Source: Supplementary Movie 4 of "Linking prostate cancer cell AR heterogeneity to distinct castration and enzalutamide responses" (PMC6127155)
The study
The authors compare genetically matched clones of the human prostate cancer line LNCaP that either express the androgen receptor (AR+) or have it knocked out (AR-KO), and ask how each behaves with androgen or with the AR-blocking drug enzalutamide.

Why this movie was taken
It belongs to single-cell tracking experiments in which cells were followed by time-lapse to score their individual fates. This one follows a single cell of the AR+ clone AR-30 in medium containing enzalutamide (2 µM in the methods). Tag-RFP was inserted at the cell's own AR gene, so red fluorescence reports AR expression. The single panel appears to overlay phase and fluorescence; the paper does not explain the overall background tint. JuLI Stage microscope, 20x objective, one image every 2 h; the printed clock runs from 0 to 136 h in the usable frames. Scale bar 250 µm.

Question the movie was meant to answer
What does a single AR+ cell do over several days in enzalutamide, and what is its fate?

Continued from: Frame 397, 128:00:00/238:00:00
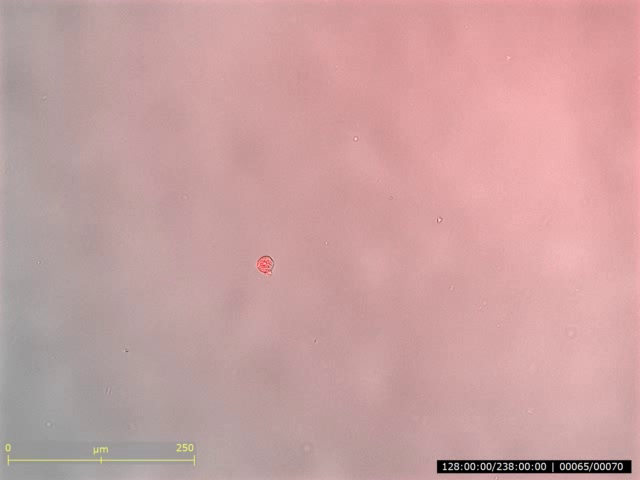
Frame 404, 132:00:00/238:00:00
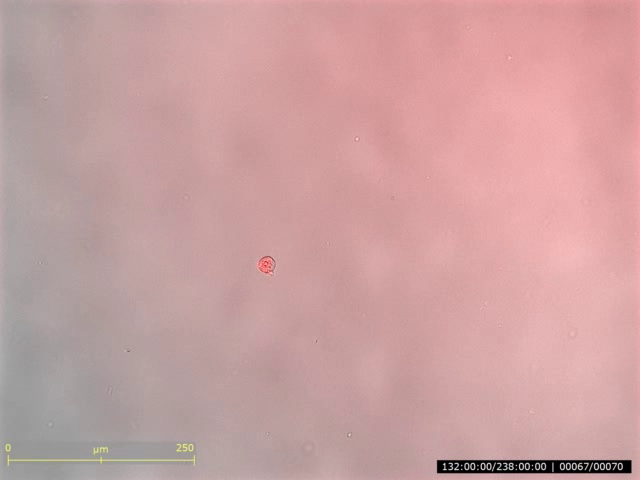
The cell does not recover from its loss of Tag-RFP, which fits a dead or irreversibly failing cell better than recoverable quiescence. By 132 h the signal has slipped a little further, to about 60% of its 124 h level, so most of the fall came in the first 2–4 h and the rest is slow. Probably, soluble reporter escaped early, and what remains is bound, trapped or only slowly leaking.

The body is still one sphere about 22–23 µm across, fixed in place with its small remnant on the same side, and the quiet spell is now about 36 h. The thin dark outline and granular interior that replaced the thick, smooth rim at 126 h persist, with a spot near the centre that varies slightly in contrast between images. There is no renewed adhesion, cortical contraction or division, and the cell has not broken into fragments. The residual Tag-RFP shows only that some reporter is left; it does not show that the cell is making AR or is alive.

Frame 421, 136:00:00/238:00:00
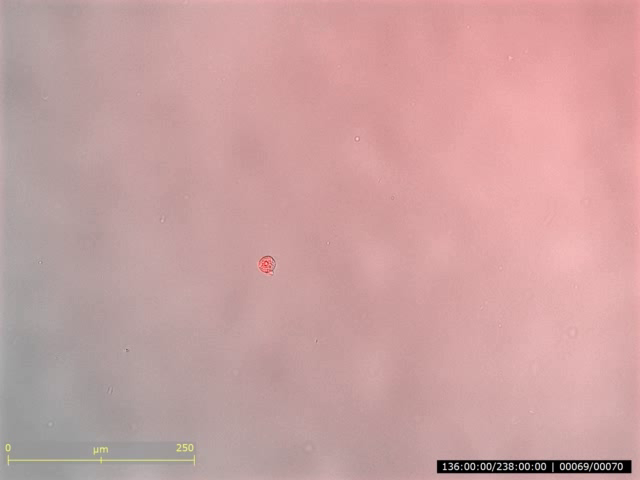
The cell ends the usable recording motionless, granular and with much of its Tag-RFP gone, the state expected of a cell that has died without fragmenting. Over these 4 h the signal stays at about 60% of its 124 h level and does not recover. The body is still one sphere about 22–23 µm across, fixed in place with its small remnant, and the quiet spell totals about 40 h. The thin dark outline and granular interior have now lasted 10 h, so the change at 126 h was lasting.

Over 136 h in enzalutamide, the cell migrated, rounded, respread, rounded again, blebbed, stopped and then lost Tag-RFP, without one visible division. LNCaP cultures usually double in roughly one and a half to three days, so this fits failed proliferation ending in death, although no viability dye proves it. Carrying AR did not ensure proliferation or survival here. AR-KO cells in the study's companion movies divide repeatedly in enzalutamide, while another AR-30 cell stays single but spread, so death is not every AR+ cell's fate. Whether enzalutamide, isolation or poor adhesion killed this cell needs untreated AR+ cells for comparison.

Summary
The system is one isolated LNCaP AR-30 cell that carries AR reporter protein while enzalutamide blocks AR. Its behaviour reflects a contest between adhesion with protrusion, probably actin-driven, and contractile cortical tension, probably from myosin. At 0 h it was attached and polarised. From 2 to 12 h it extended and reversed polarity; by 16 h it had swung about 50 µm one way, then recoiled and by 24 h had migrated about 170 µm the other way. It was round by 28 h and stayed so through at least 46 h, then respread as a single cell by 50 to 58 h, with a brief collapse at 56 h, showing that rounding was reversible. It rounded again at 60 to 62 h, partly respread at 70 h, and bulged with lobes from 74 h. It jumped about 36 µm between 92 and 94 h, then stayed inert from 96 h. Between 124 and 126 h Tag-RFP fell abruptly and the body turned granular; by 136 h the signal was about 60% of its 124 h level. No division was visible. Adhesion and protrusion probably failed first, then cortical activity, and finally the membrane; the underlying cause is unknown.

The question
The movie answers the question for this cell. It did not visibly divide during 136 h in enzalutamide: one cell is present at 0, 58, 78, 124 and 136 h. Its likeliest fate is death: a spindle at 58 h, blebs at 78 h, an inert sphere by 124 h, then a sudden, lasting Tag-RFP loss at 126 h, which fits membrane permeabilisation. The authors' legend also describes the cell as dying. The death route is not shown, and no viability dye was used. In the companion movies, also in enzalutamide, AR-KO cells divide repeatedly and another AR-30 cell stays single but spread, so AR+ cells do not all die. Without untreated AR+ cells, the movie cannot show that enzalutamide caused this death.

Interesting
First, the cell rounded for at least 18 h and then respread undivided. This could be reversible loss of adhesion or mitotic slippage. I am confident of the event but not the cause; a histone marker, a FUCCI cell-cycle reporter and a stickier substrate would separate them.

Second, the cell bulged with lobes for about a day without fragmenting, jumped about 36 µm, then became still. Another AR-30 cell in the study recovered from a lobed, rounded phase, so lobes alone do not predict death. This could be slow apoptosis, or bleb-driven movement or drift followed by energy failure. I am moderately sure the lobes are blebs. Caspase-3/7 and membrane-integrity dyes, faster imaging, and caspase or ROCK inhibitors would test this.

Third, Tag-RFP held steady through most of the inert period, then fell by about a quarter in 2 h. A soluble reporter escaping as the membrane fails is the best reading, as in other dying cancer cells (PMC5253725), and a rounded cell in the AR-KO movie lost GFP in the same sudden way. I am fairly sure of the fall, less sure of its mechanism. It implies that the cell held its contents for about 28 h after it stopped moving, so when death began is unknown. A propidium dye and a mitochondrial potential dye would time it.

